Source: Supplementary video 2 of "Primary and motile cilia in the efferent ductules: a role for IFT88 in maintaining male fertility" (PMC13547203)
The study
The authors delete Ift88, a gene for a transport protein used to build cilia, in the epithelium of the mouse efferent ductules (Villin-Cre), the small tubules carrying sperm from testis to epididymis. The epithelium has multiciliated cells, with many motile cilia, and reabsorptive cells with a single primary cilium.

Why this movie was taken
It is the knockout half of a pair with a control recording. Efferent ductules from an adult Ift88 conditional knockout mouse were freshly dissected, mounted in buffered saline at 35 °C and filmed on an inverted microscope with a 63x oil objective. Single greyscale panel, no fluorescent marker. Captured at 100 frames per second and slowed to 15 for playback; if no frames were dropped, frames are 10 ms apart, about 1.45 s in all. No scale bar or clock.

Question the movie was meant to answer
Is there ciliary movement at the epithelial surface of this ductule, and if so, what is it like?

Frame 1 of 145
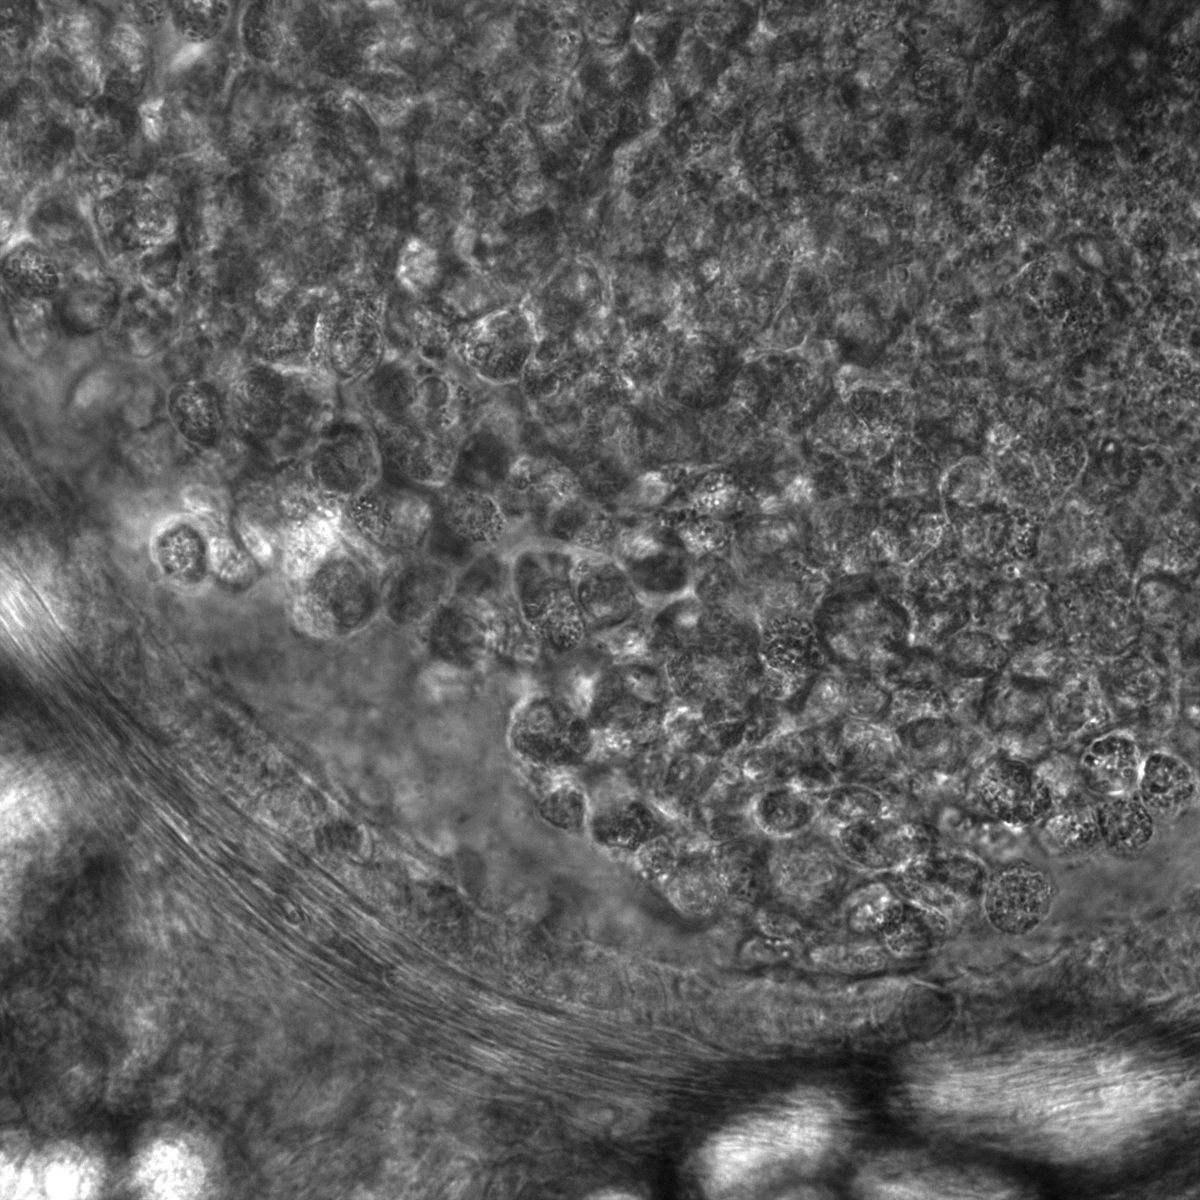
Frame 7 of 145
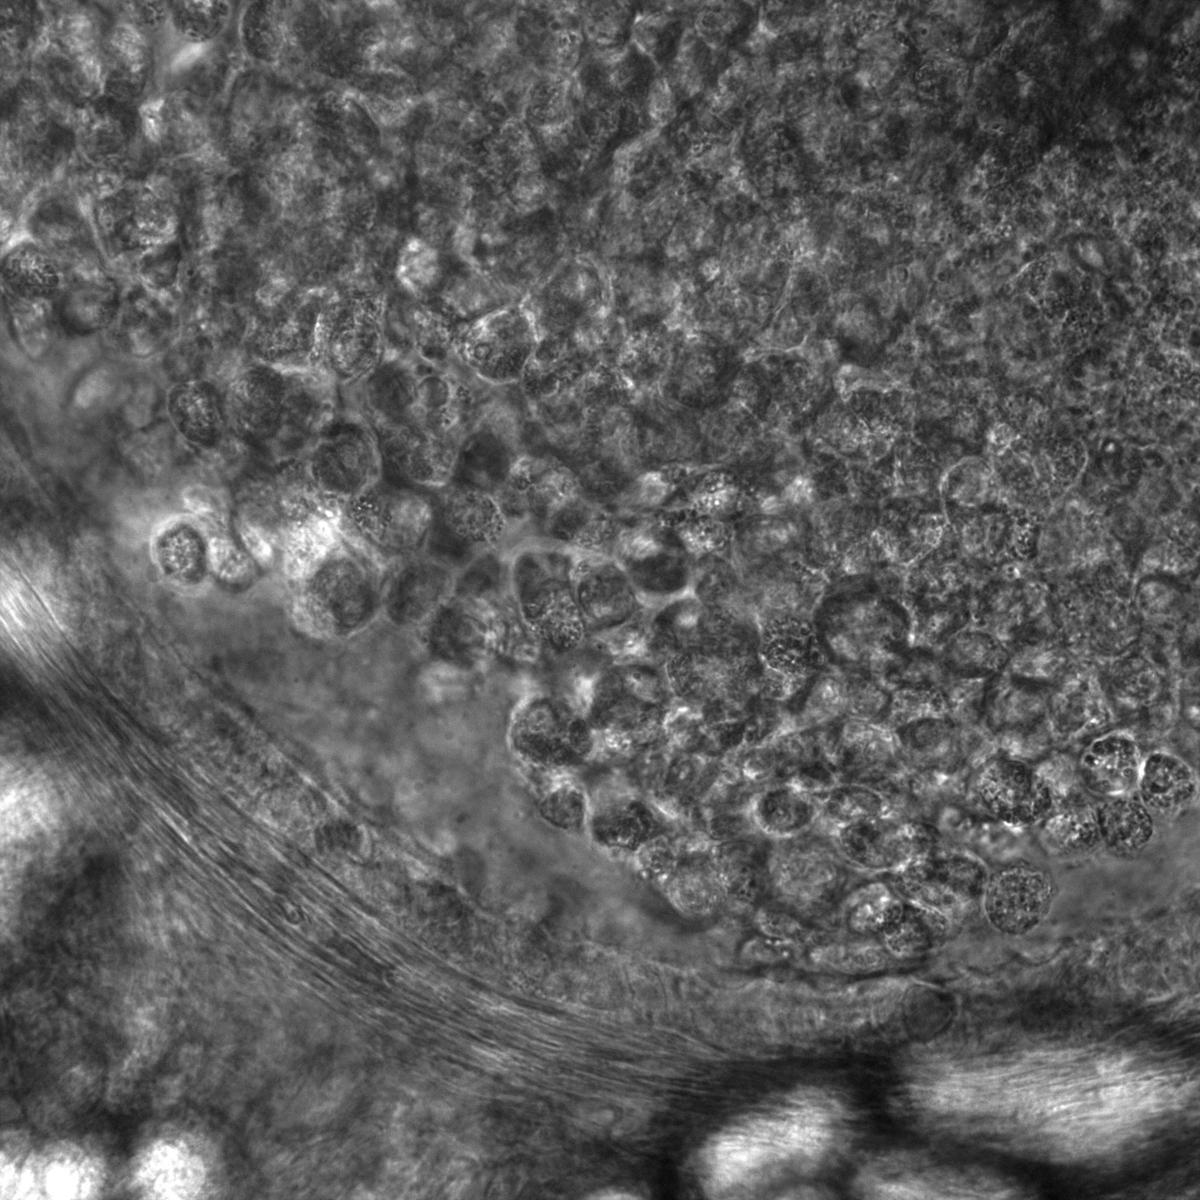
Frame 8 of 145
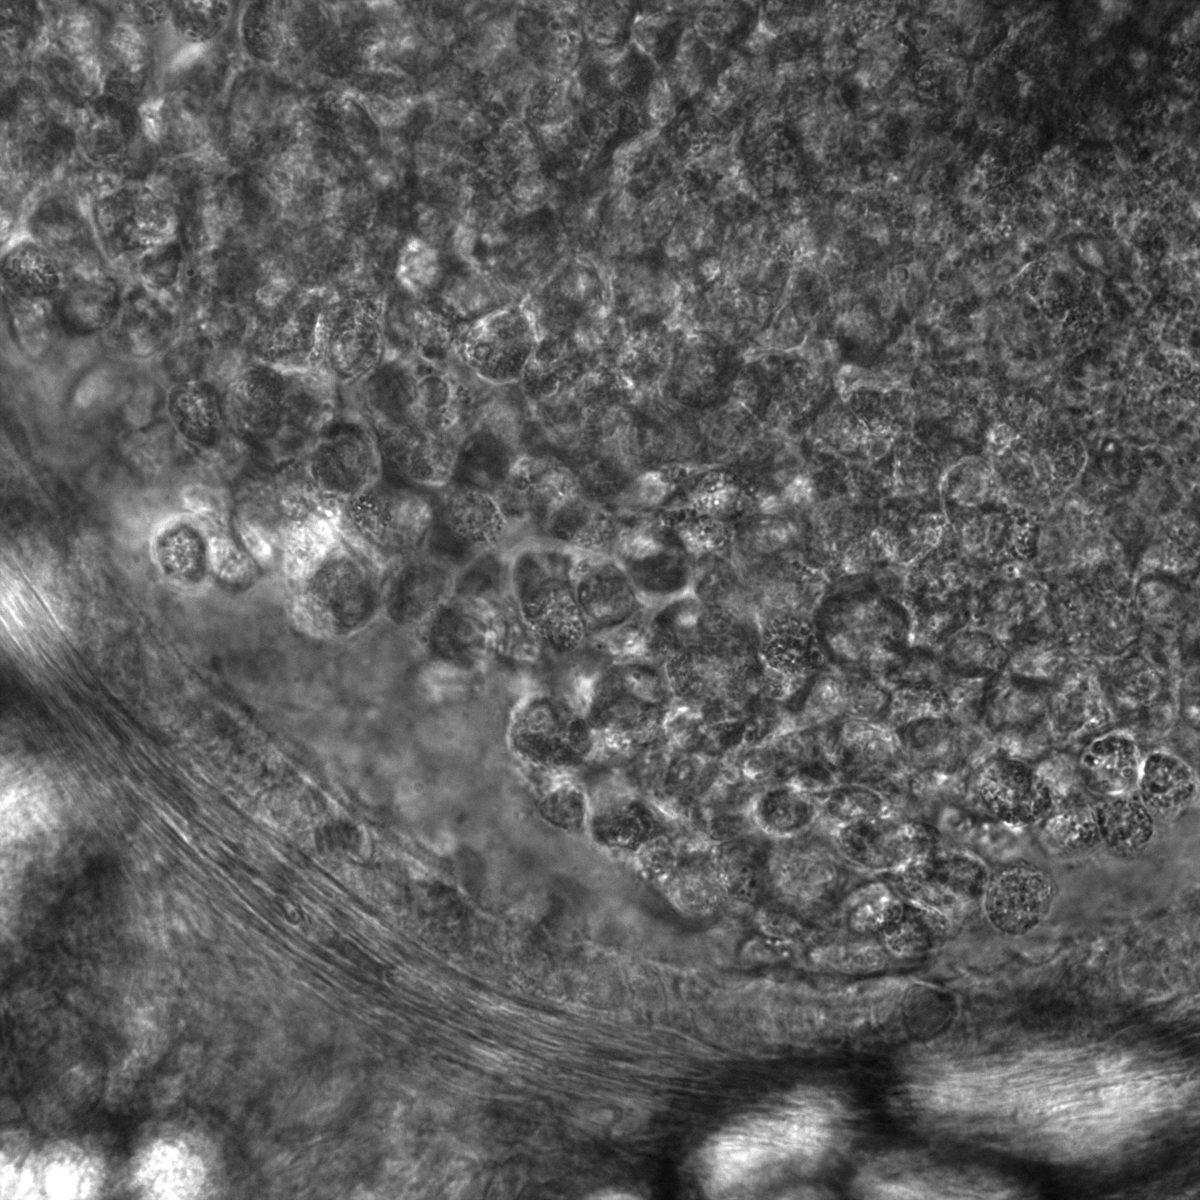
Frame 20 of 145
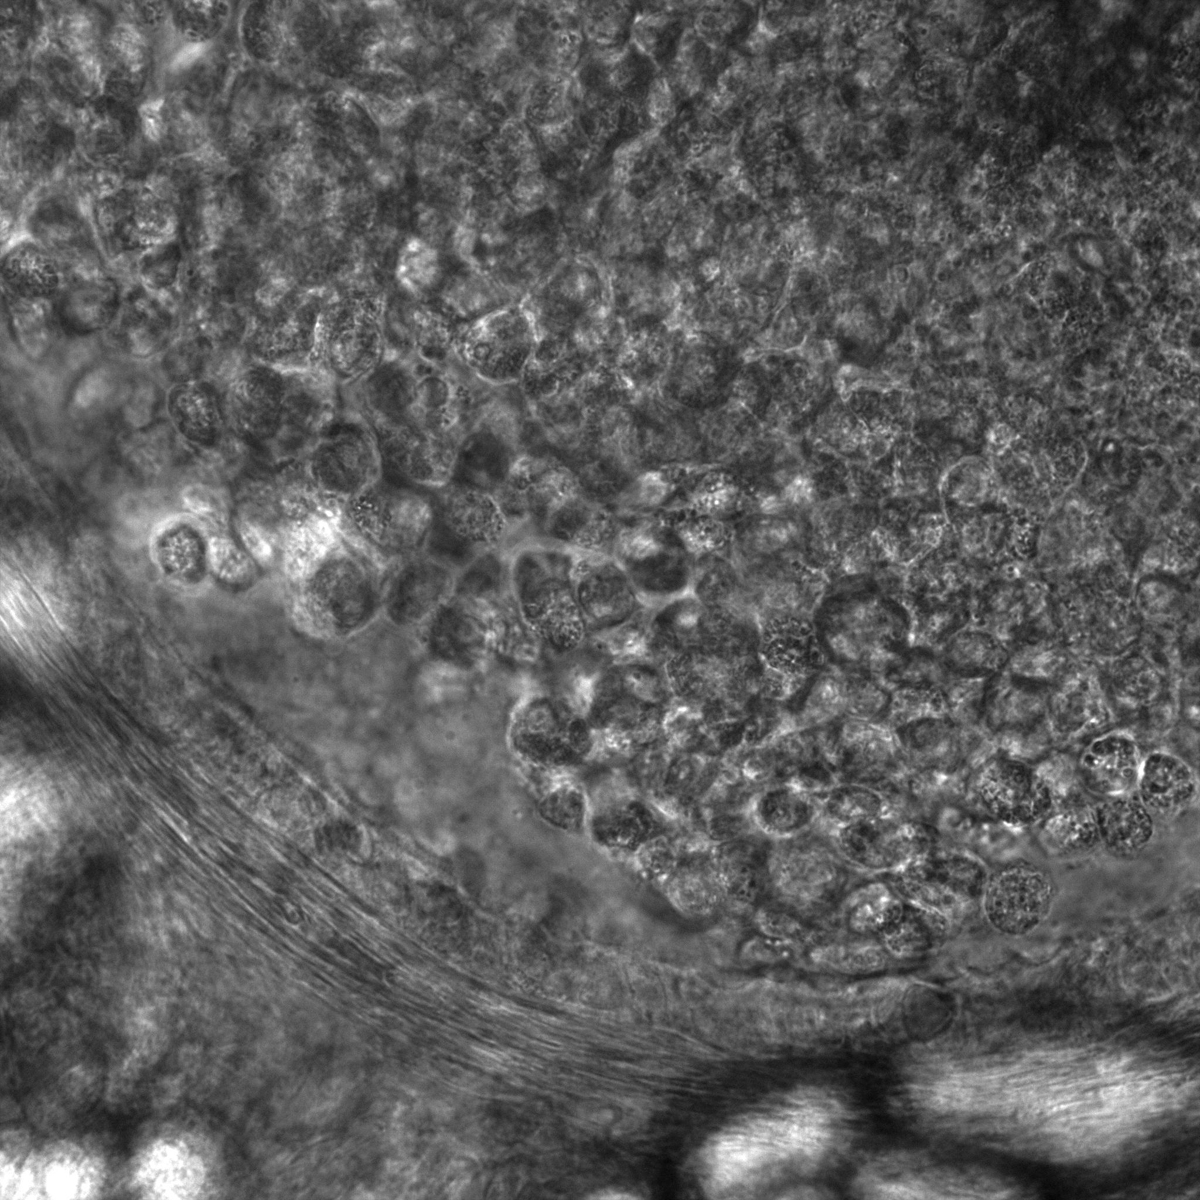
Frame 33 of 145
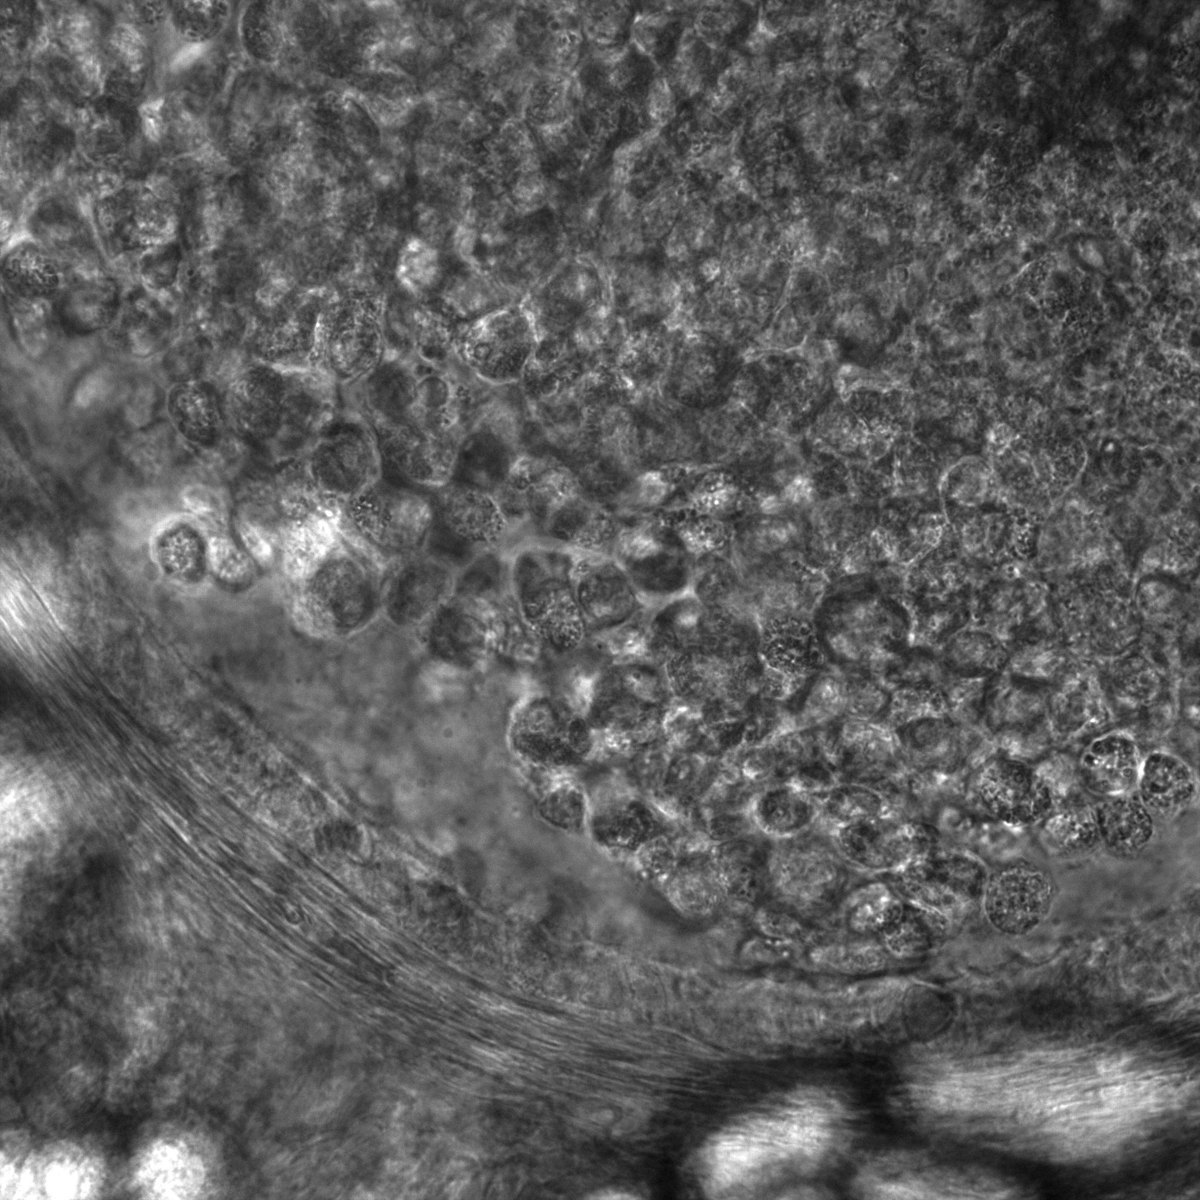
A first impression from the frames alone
The lumen is packed with rounded, granular cells of several sizes, with no sperm tails made out. Seen: rounded cells with granular, ring-like or vacuolated interiors fill most of the lumen, keep their neighbours for the whole recording, and show no tails that I can make out. Known: efferent ductules normally carry mainly sperm in dilute fluid, and other mouse mutants with defective efferent-ductule cilia have dilated or congested ductules. Inference: these may be shed round germ cells, macrophages or other leukocytes, detached epithelium, or a mixture. If immune cells, this would be an inflammatory response to stasis; if germ cells, early shedding from a testis under back-pressure. Dissection could also have squeezed cells into the lumen.

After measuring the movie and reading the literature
Round cells pack one mutant sperm duct
In one live recording from a mouse whose sperm-carrying ductules cannot build normal cilia, the duct is packed with round granular cells, which matches what the authors report in stained sections; another mutant ductule is packed with sperm instead, and the identity of the round cells is untested.

The untested part comes first. What these cells are, and why they collect, cannot be decided here: no movie carries a germ-cell, leukocyte or cell-shedding marker, and the ductule segment is not stated.

What is seen is clear. In this recording, attributed to an adult Ift88 conditional knockout, the lumen beside a narrow fluid cleft is filled with rounded, granular or vesicle-filled cells. Fifteen usable hand-fitted cells are 46-104 pixels across, about 8-18 um on an inferred scale. Fifteen of sixteen tracked cells moved no more than the global drift; one at the free edge crept about 1.4 pixels. The recording lasts only 1.45 s. Beating-band motion occupies 0.04% of blocks, against 19.6% in the live control. So no tail or cilium beats detectably, but still tails are not excluded: synthetic ones were mostly hard to see, and a few real threads are present.

Other movies limit the claim. Both control movies opened, one live and one fixed, have open lumens. The one other mutant movie opened, a fixed confocal stack, also has a packed lumen, but with narrow bright sperm heads in a mat of tails. Only 5 of 443 segmented lumen objects were large and round, and these lie in crowded heads; the segmentation also fails on known round wall nuclei, so it is weak evidence. Round cells therefore fill one of two mutant lumens examined. They are not a general feature of mutant ductules.

The source paper reports this split. The Fig. 2D legend says proximal mutant ductules accumulate sperm while conus and distal ductules lack sperm and contain ectopic round luminal cells. Supplementary Fig. 4 describes round cells at three weeks, before sperm production. The Discussion passages read attribute blockage to sperm and do not identify the round cells. I rely on legends, because figure images were refused.

The likeliest reading, at 0.75, is that the movie shows those reported cells alive. Shed germ cells, phagocytes and detached epithelium remain open; lysosome increase and epithelial thinning fit the last, round cells in the rete testis fit an upstream source, and inflammatory cells around chemically blocked rat ductules make immune cells possible. Related cilia mutants are described as sperm-filled in the passages read. Dissection packing is less likely but not excluded.

New beyond the paper is only a live view of dense packing in one field. Markers on in situ fixed, segment-mapped ductules would settle identity.

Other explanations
1. Shed germ cells. For: round cells also lie in the rete testis at 3 weeks, before sperm production; some adult seminiferous tubules are altered. Against: many interiors look more vesicle-filled than a typical round spermatid (by eye); no round germ-cell nuclei were obvious among the sperm in the one fixed mutant stack.

2. Macrophages or leukocytes. For: vacuolated interiors, wide size range; inflammatory cells gather around toxicant-blocked rat ductules. Against: those lie around the duct, with sperm and debris in the lumen; no immune marker; no text hit for macrophage, leukocyte or inflammation; none obvious in the sperm-filled stack.

3. Detached epithelium. For: epithelial thinning and more lysosomes reported. Against: a thin wall layer remains in this movie, and the fixed mutant stack shows a continuous epithelium; no detachment described.

4. Squeezed in at dissection. For: live tissue was dissected and mounted, and the fixed mutant stack holds sperm instead. Against: the live control prepared alike is clear, and stained sections contain round luminal cells. About 0.15 as main cause.

5. Wrong tissue or label. About 0.05; lack of beating agrees with the text on video 2.

6. Packed sperm misread as round cells. Against: individual cells have closed round outlines and granular interiors, unlike the narrow heads and tail mat of the fixed stack. Hidden still sperm between them cannot be excluded.

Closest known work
Nearest: PMC13547203 (opened), same mutant, round luminal cells in adult sperm-free segments and in 3-week tissue. What is left as new: only a live view showing dense packing in one field.
PMC8182409 (passages opened): miR-34/449 double knockout, dilated ductules with aggregated sperm; round cells not mentioned there.
PMC12065702 (passages opened): Ift140 Foxj1-Cre, dilated ductules with sperm; degenerated germ cells sloughed in seminiferous tubules, not reported in ductules.
PMC8834061 (passages opened): review, sperm aggregation and obstruction when multicilia fail.
PMC6044326 (passages opened): carbendazim-treated rat, lumen with sperm and debris, inflammatory cells around it.
PMC5398719 (passages opened): Slc9a3 knockout, dilated calcified ductules.
PMC7942197 (not opened, abstract only): macrophages and dendritic cells capture sperm in inflamed human epididymis.

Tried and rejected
Hough circle counting failed on visible cells and gave the same count in both movies. Absence of tails by eye: rejected as a general claim after synthetic tails were mostly hard to see. Identity by size or granularity: rejected, candidate types overlap. Nuclear segmentation in MOESM6 found 5 of 443 lumen objects round and at least 5 um across; on the overlay they sit in crowded sperm heads. It cannot prove absence, because the same segmentation broke the known round wall nuclei into bright spots (only 2 of 294 wall objects passed), and the scale and lumen line were set by eye. Figure images: refused.

